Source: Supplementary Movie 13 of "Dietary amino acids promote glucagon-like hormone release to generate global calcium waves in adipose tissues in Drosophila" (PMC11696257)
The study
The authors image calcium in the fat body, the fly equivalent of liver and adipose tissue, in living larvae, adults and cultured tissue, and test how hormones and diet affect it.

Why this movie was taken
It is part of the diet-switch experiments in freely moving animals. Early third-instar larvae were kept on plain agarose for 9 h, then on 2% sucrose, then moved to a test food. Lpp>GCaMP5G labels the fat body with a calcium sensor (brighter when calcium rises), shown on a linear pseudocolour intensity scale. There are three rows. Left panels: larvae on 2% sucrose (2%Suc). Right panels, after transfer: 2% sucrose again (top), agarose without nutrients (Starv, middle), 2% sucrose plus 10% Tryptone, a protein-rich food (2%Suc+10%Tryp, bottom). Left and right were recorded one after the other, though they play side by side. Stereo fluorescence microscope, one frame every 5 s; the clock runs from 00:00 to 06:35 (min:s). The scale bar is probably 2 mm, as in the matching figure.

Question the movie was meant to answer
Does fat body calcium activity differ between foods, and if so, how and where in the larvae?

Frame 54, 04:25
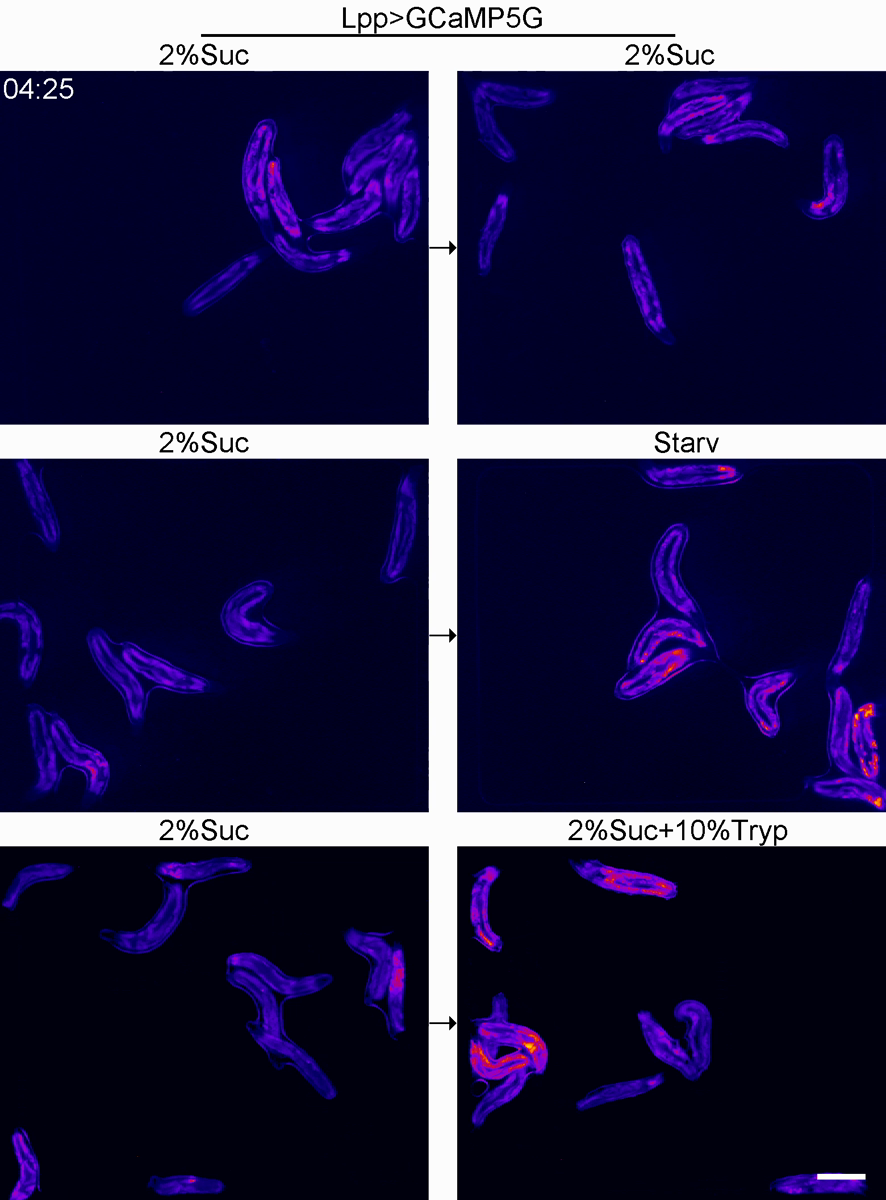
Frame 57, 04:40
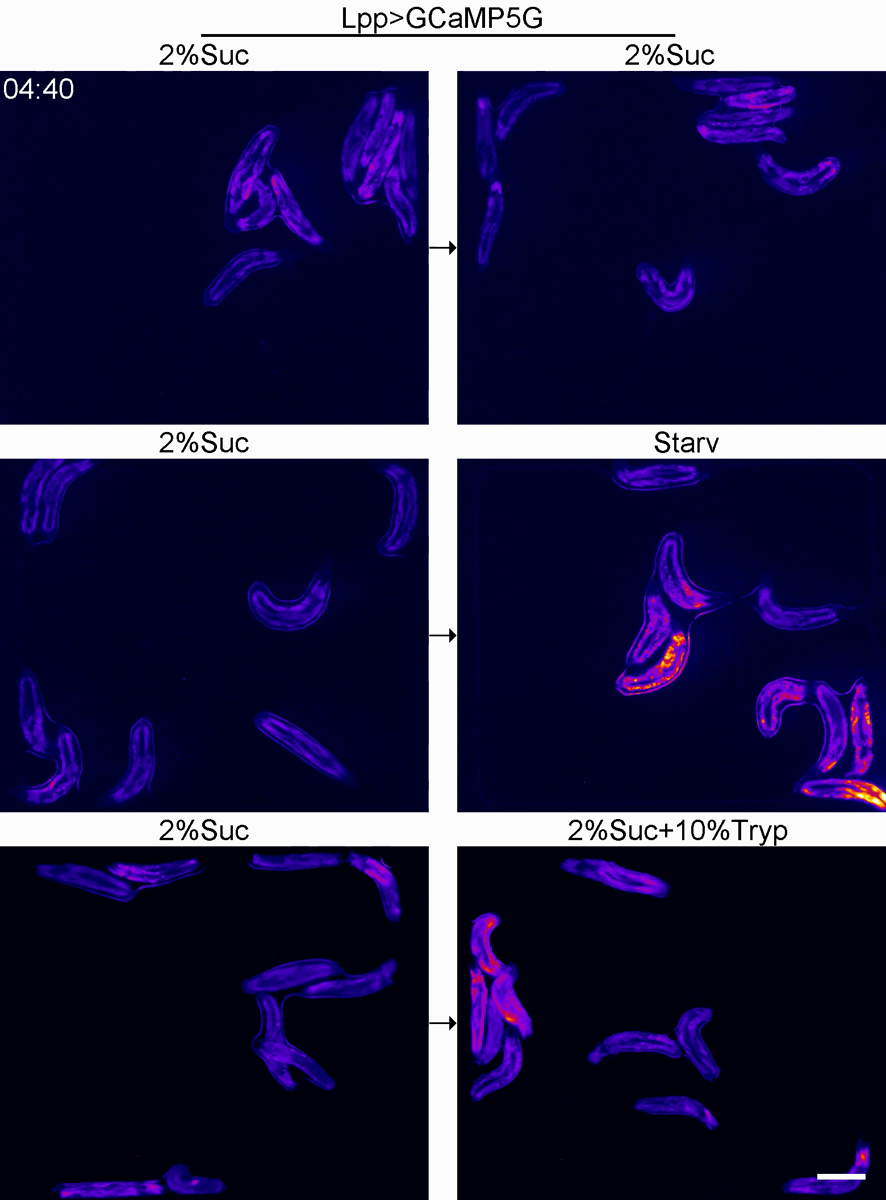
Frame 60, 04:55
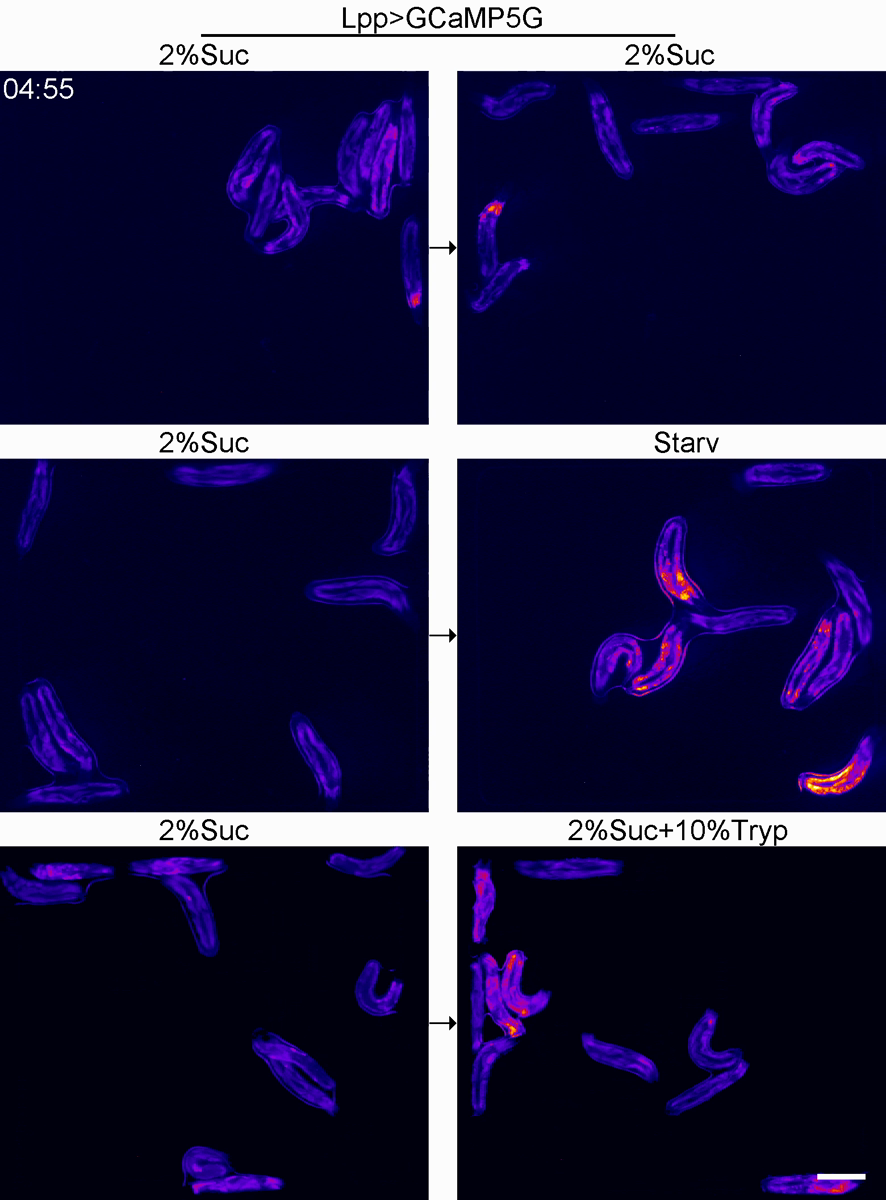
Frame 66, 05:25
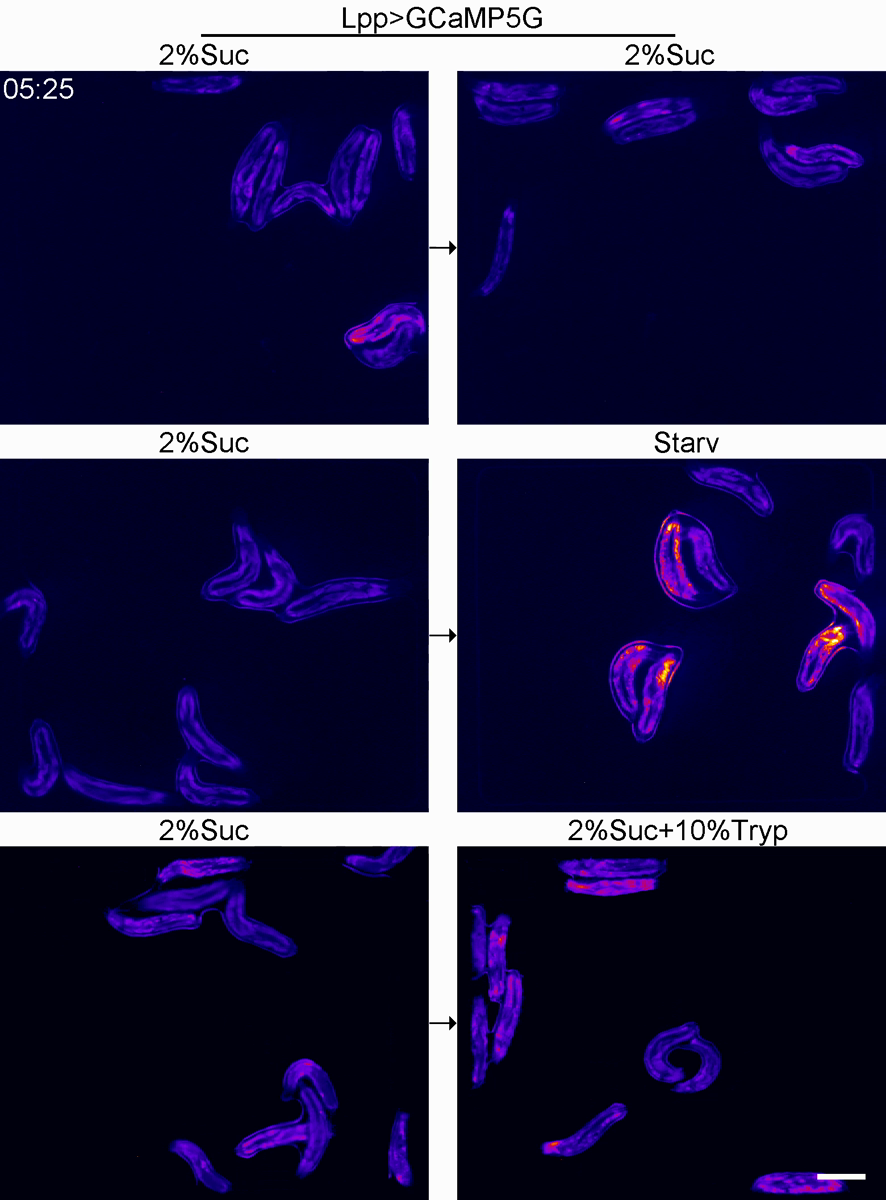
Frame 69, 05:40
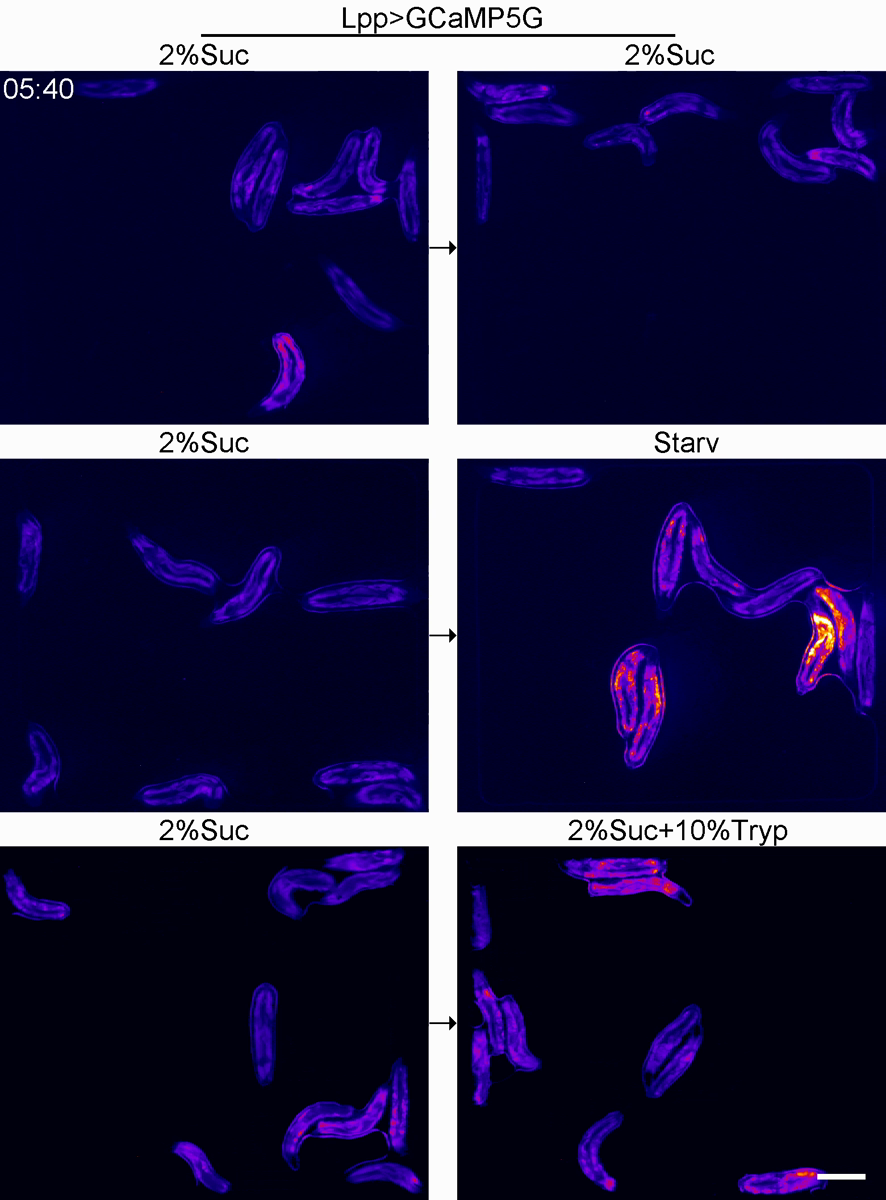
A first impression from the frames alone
One lobe of a fat body fires along its length while its partner lobe in the same larva stays much lower. In the frames, GCaMP5G lines one lengthwise lobe as a bright strip or chain of patches while the parallel lobe of the same animal shows far less signal. Both lobes share the same hemolymph, so a circulating hormone alone should drive them together (established knowledge). One-sided recruitment suggests the lobe itself gates the response, through coupling within the lobe, side-specific sensitivity or local delivery (inference). The notes record the lobe activity but do not use it against a purely hormonal wave. Body roll that brings one lobe nearer the lens is the main alternative.

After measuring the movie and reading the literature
Two sides of fat body fire separately
In one starved fly larva, the front of one side of the fat body lit up with calcium and about 45 seconds later the front of the other side did, so neither side stayed silent but they did not fire together.

First, what could not be tested: Movie 13 shows no calcium-insensitive reference, and no lobe-wise knockdown exists for moving larvae. Cause is open.

The finding rests on one larva and two events. The two animals cited are one: it hardly moves between frames 61 and 64 (judged by position). The larval fat body appears here as two long strips. In event 1 (frames 55-60) the front of the left strip leads, up to 2.3 times the right, while the back of the right strip is the brighter. In event 2 (frames 64-67) the front of the right strip leads, up to 4.8 times, and the left front follows 25-30 s later, reaching about half that height. The whole-strip ratio is 2.05 at frame 66 and 1.0 by frames 68-70. So the asymmetry is real, but no strip fired along its whole length with a silent partner, and the leading side switched within about 45 s.

Roll is a lesser rival. The front ratio jumps from 1.16 to 3.55 between frames 62 and 64, and at frames 67-70 the left strip about doubles while outline and spacing hardly change. The half-height left peak may still owe something to depth.

Does this count against a circulating hormone? Not by itself. In one immobilised larva (Movie 1), 3 of 3 waves recruit both sides, with the right head region late by 15, 25 and 40 s; across 15 band-waves the right is late in 10, tied in 3 and early in 2, a bias that pure jitter does not predict. In one Movie 6 control the sides correlate at 0.87-0.96 with lags up to 10 s, shorter than here. With AKH overexpressed, correlation falls to 0.03-0.46, so sides can fire independently. With Inx2 knocked down it is lower in 4 of 5 bands but higher at the tail; this does not settle the role of coupling.

Against a common effect: 0 of 76 isolated larva-frames in the starved panel exceeded 1.5-fold by halves, and their spread matches sucrose. That measure is blunt: it misses one of two known frames.

Best reading: staggered regional firing within AKH-driven activity, as random local waves or as unevenness in a global wave; I cannot separate them. The 45 s gap favours local waves. The source paper already describes random local waves in vivo and noise-driven asynchrony (Fig. 5I-J), and its kymographs average across the body. The passages read contain no left-right comparison, and four searches found none. What is left as new is small: lobe timing in one larva. Traces of many immobilised starved larvae with mRuby3 would decide it.

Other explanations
(1) Body roll or depth, as the main cause: about 15%. FOR: free movement, low magnification, strong bending in event 1, no reference shown; the half-height left peak could be depth. AGAINST: front right/left is 1.16 at frame 62 and 3.55 at frame 64; the left lobe about doubles at 67-70 with outline nearly fixed. A turn between events that swaps image sides was not tested.
(2) Lobe-level gating or fixed side-specific sensitivity: about 7%. FOR: fronts fire separately; in Movie 6 Akh-OE, where AKH is made in the fat body, the two sides are nearly uncorrelated (r 0.03-0.46), so tissue can fire side by side independently. AGAINST: the leading side switched (n=2 events), and both lobes responded, so no fixed dominant side.
(3) Within-lobe gap-junction coupling: this is one form of the local-wave reading, not excluded. Movie 6 Inx2-i (1 larva) has lower left-right r in 4 of 5 bands (0.66-0.81; tail 0.96, higher than control). That shows side differences survive knockdown; it does not show what coupling does within a lobe.
(4) Splice, duplicate or display scaling: under 3%.

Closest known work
Nearest: PMC11696257 (source, opened). Same: random local and global AKH waves in the same tissue, asynchrony from noise. New: only the lobe-by-lobe timing in one larva.
PMC11213180 (preprint, opened by keyword): same claims, global period about 300 s; no lobe comparison in the passages read.
PMC4980486 and PMC5317010 (not opened, abstract openings only): calcium waves and local spikes in wing discs, a different tissue.
Four searches (23, 24, 28, 29) gave no paper on left-right fat body timing.

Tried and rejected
Automatic halves of isolated straight larvae: 0 of 76 larva-frames in the starved panel, and 0 of 566 in all eight panels, exceeded 1.5x. Starved median |log2 LR| 0.10, p90 0.28, like sucrose (0.11-0.15, 0.24-0.29): no sign that starvation or brightness raises whole-half asymmetry (bright third: median 0.11, p90 0.40). Movie 4 Luc-i 0.19 and 0.41 (n=60) v AkhR-null 0.12 and 0.22 (n=91). This goes against the effect being common. Positive control on the known case: log2 0.44 and 0.63, front third 0.96 and 1.27, so frame 65 (0.44) falls below the 1.5x cut and the measure is blunt; it also leaves out curled and touching larvae.
Movie 6 AkhR-null ratios are near the noise floor (95th centile up to 1.05) and were not used as a roll control.
My first report treated the larva as two animals, called the cause jitter at 75%, and said 'most waves'; those are withdrawn.

